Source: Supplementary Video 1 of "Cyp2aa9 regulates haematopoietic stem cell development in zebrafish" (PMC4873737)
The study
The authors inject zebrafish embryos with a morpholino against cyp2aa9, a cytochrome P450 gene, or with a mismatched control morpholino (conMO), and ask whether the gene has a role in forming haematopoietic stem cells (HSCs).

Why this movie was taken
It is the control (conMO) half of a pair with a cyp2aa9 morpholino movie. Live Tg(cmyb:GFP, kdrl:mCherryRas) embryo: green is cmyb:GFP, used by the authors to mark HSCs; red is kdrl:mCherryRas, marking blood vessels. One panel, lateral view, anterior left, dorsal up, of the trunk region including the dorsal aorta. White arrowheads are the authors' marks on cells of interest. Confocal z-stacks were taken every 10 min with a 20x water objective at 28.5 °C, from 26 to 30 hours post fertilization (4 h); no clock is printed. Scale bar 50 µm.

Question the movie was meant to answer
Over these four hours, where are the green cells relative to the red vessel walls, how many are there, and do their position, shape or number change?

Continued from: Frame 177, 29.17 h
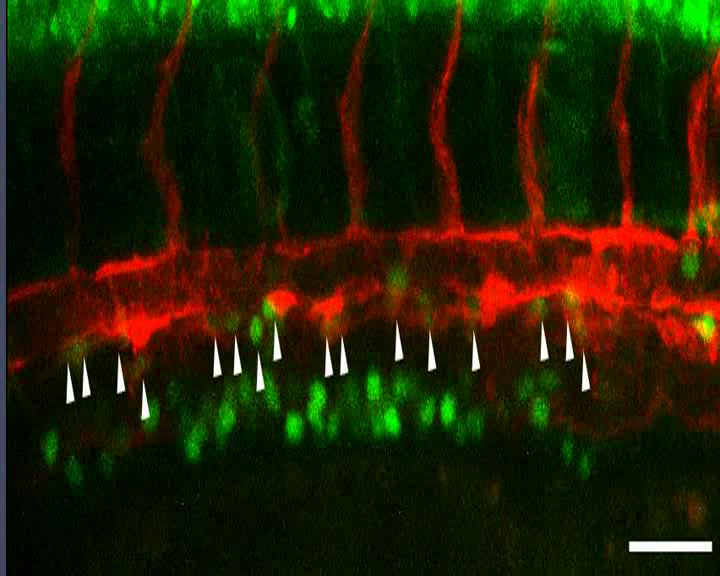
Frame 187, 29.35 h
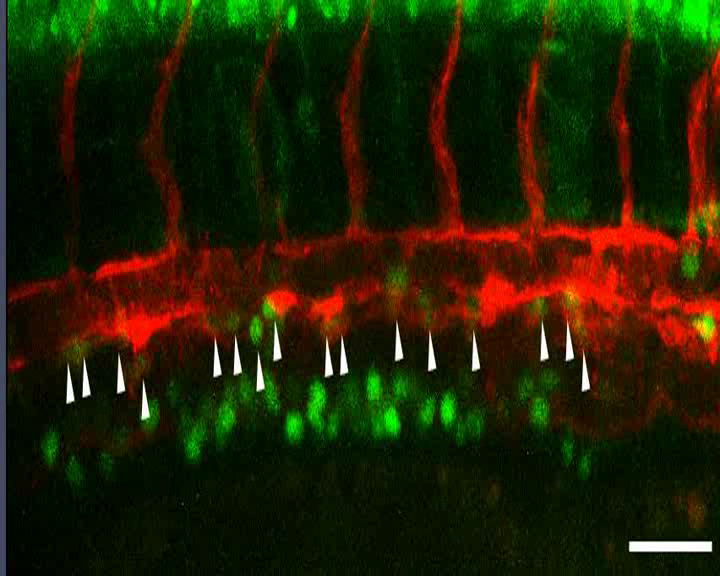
The haemogenic floor shows no resolvable change over this interval. The anterior cell of the bright pair remains a compact cmyb:GFP oval just under the aortic floor, with the same narrow, dim boundary from its partner at the kdrl-labelled wall. It neither moves further from the wall nor returns to it. All sixteen marked cells keep their places, the posterior-most ventral pair stays as two bodies, and the GFP cell near the posterior aortic roof has not moved on.

As in earlier still stretches, this is probably one stack held on screen, so the persistence of the boundary is not independent evidence that the cell has detached. Its apparent separation still rests on about one sampled time point. After its earlier return to the wall, another recoil remains plausible. Movement away from the partner in the next distinct stack would strengthen the case for exit, whereas renewed contact would favour a tether.

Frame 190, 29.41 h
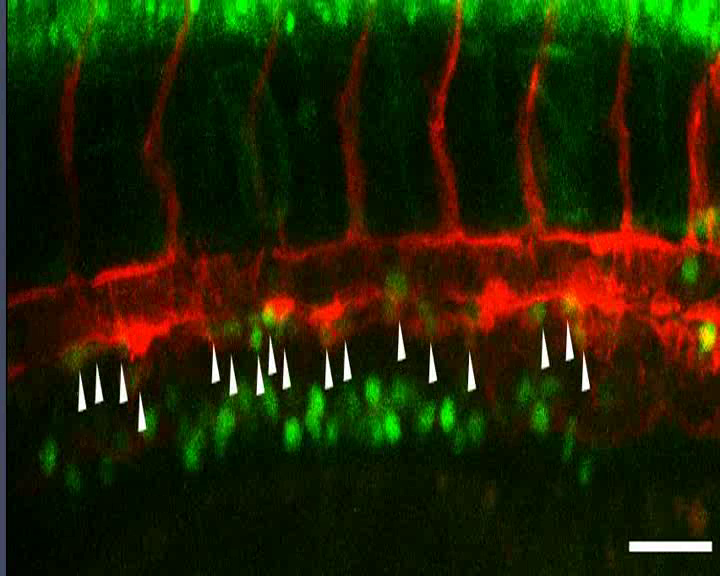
The anterior cell of the bright pair has neither left the aortic floor nor recoiled to it in this new stack. It sits about 5 µm further ventral, but its partner, the wall and the ventral cells shift almost as far, so its distance from the partner is essentially unchanged. Its cmyb:GFP body is slimmer, and a faint trace of signal rises from it toward floor level. This is probably a thin link to the wall, which slightly weakens the case for detachment, although blur or a cell at another depth could look similar. The partner's GFP now overlaps kdrl more strongly, as expected of a cell still in the endothelium, or of a small change in sampled depth.

Under the anterior floor, the GFP/kdrl-overlapping exit candidate lies about 5 µm further from the aortic roof, again without a resolved break from the wall.

Marks rise to seventeen. The new one points to weak GFP just beneath the partner that was already faintly visible, so recruitment isn't shown. The two posterior-most ventral bodies move further apart, from about 14 to 20 µm, so they behave as separate, probably motile cells; whether they are sisters remains unresolved.

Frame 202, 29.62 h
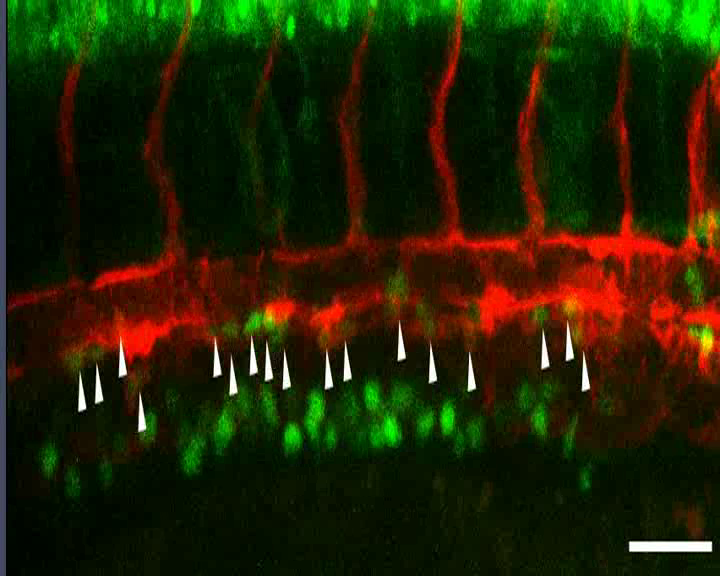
The anterior cell of the bright pair has recoiled to the aortic floor again, so its apparent separation was not completed exit. After a still stretch that is probably one held stack, its cmyb:GFP body moves about 10 µm dorsally in one step. It now lies along the floor, touching its partner, with the dim boundary gone, while most ventral cells hold position. This supports reading the faint trace above it as a tether, perhaps shortened by actomyosin contraction, although a change in sampled depth could mimic the return.

The partner's kdrl overlap is weaker again, so its earlier increase was probably depth rather than endothelial identity. The mid-trunk cell projecting toward the lumen stays put.

Seventeen marks remain; one anterior mark moves up to weak signal at the wall, so neither recruitment nor loss is shown. The two posterior-most ventral bodies separate further, to about 26 µm, and the GFP cell near the posterior aortic roof elongates, both suggesting motile cells.

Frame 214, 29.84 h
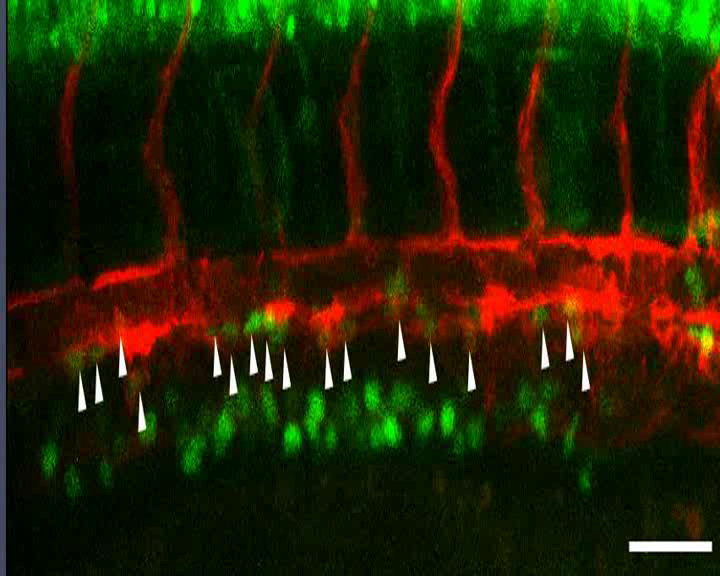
The haemogenic floor shows no resolvable change over this interval. The anterior cell of the bright pair stays along the aortic floor touching its partner, all seventeen marked cells keep their places, and the two posterior-most ventral bodies move no further apart. As in earlier still stretches, this is probably one stack held on screen, so the latest recoil still rests on about one sampled time point and a lasting re-anchoring is not shown.

Two neighbouring posterior cells show the range of states in this floor. One has cmyb:GFP overlapping strong kdrl signal within the wall, while the other is a small GFP body tucked just beneath the wall with less kdrl overlap. The second may be further along the blood programme or loosening from the wall, but differences in depth or reporter level could explain the contrast.

Near 30 h, then, this control has GFP-positive cells at a changeable floor, without a clearly resolved exit.

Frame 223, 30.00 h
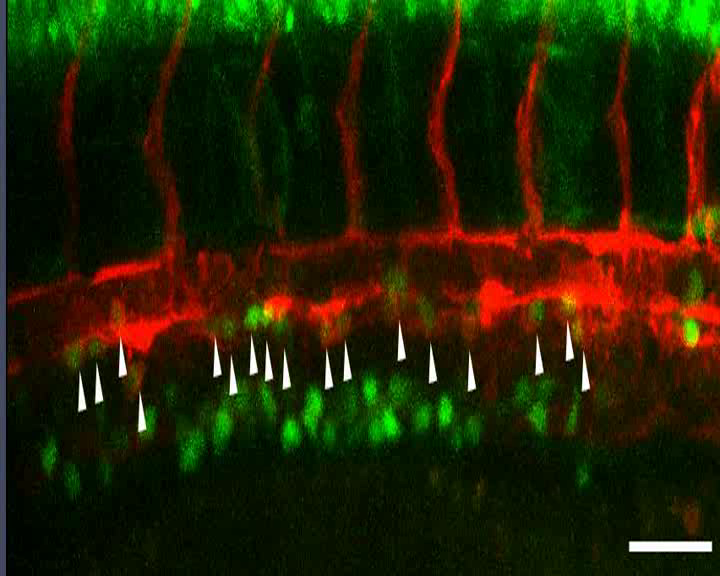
The anterior cell of the bright pair is still in the aortic floor in what looks like a new stack, so its latest return now rests on two time points and was not merely a momentary recoil. Its cmyb:GFP body is rounder beside its partner, and its slight dorsal shift is shared with the vessels. The anterior exit candidate, still GFP/kdrl-overlapping, remains just beneath the floor.

Further posterior, an unmarked, strongly GFP-positive floor cell changes more. In one step an irregular profile strongly overlapping kdrl becomes a compact oval with less overlap, about 10 µm further anterior. It was already compact before its irregular stage, so it is more likely shifting along the floor than newly rounding up; altered depth is also possible. The small marked GFP body beneath the posterior wall has not moved away.

The two posterior-most ventral bodies separate further, to roughly 35 µm, as the dorsal one stretches toward the aorta, supporting motility.

Marks stay at seventeen. Their rise from eleven over four hours mixes re-marking with possible additions, and this control shows no clearly resolved exit.

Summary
Haemogenic endothelium in the aortic floor contains cells carrying cmyb:GFP, mostly weakly and often overlapping kdrl, as expected of vessel cells beginning a blood programme. In other zebrafish work such cells enter the transition from about 28–30 h (PMC11136496) and leave into the space beneath the aorta (PMC6105311), so this movie covers the approach to emergence.

The floor keeps its overall layout while individual cells change shape. Four stacks shown between about 26.7 and 27.6 h are probably out of time order: vessels, ventral cells and a wandering cell all rewind together. Placed by tissue drift, the compact pair precedes the stretched views. The anterior cell of the bright pair then extends twice: once for over an hour until its return at 28.7 h, and again at about 29.0–29.6 h. It returns both times, probably because it stays tethered, though depth sampling could contribute. Beneath the anterior floor, a rimmed GFP/kdrl-positive body moves steadily outward.

Most ventral GFP cells hold their arrangement, so blood flow is not carrying them. The posterior-most one moves about 25 µm ventrally early on, and two bodies are present there by 29.17 h.

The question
The movie answers partly. Position is clearest: the marked cells lie in or just beneath the aortic floor from 26.00 to 30.00 h, and none is clearly detached. Shape changes are clear for the bright pair: round at 26.00 h, extended at 28.18 and 29.17 h, and back together at 30.00 h.

Number is less certain. Arrowheads rise from eleven to seventeen. In the restored order they climb through twelve and fourteen to seventeen, then vary between fifteen and seventeen, so the dip at 27.37 h is not a loss. Membership changes, so new cells, newly detectable GFP and re-marking cannot be separated. The companion morphant movie has only three marks, falling to two, but one embryo of each kind cannot establish what cyp2aa9 does.

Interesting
Reaching and recoil: one floor cell extends and returns twice, suggesting reversible attempts before exit. I am fairly sure of the shapes, moderately sure of the order, and unsure of the tether. Imaging membrane and myosin reporters every 1–2 min, with and without myosin inhibition, would test it.

A probable budding cell: between 27.7 and 30.0 h the anterior rimmed body shifts about 20 µm away from the aortic roof and a similar distance anteriorly, keeping its kdrl label. This is the strongest exit candidate, although weak kdrl signal may still link it to the wall. Thin-section imaging and photoconversion would show whether it detaches.

Motile ventral bodies: the two posterior-most bodies, together about the size of the earlier single cell, move from about 14 to 35 µm apart between 29.17 and 30.00 h. They may be sister blood progenitors. Separation is fairly certain; identity and division are not. Nuclear tracking with myeloid and pronephric markers would help.

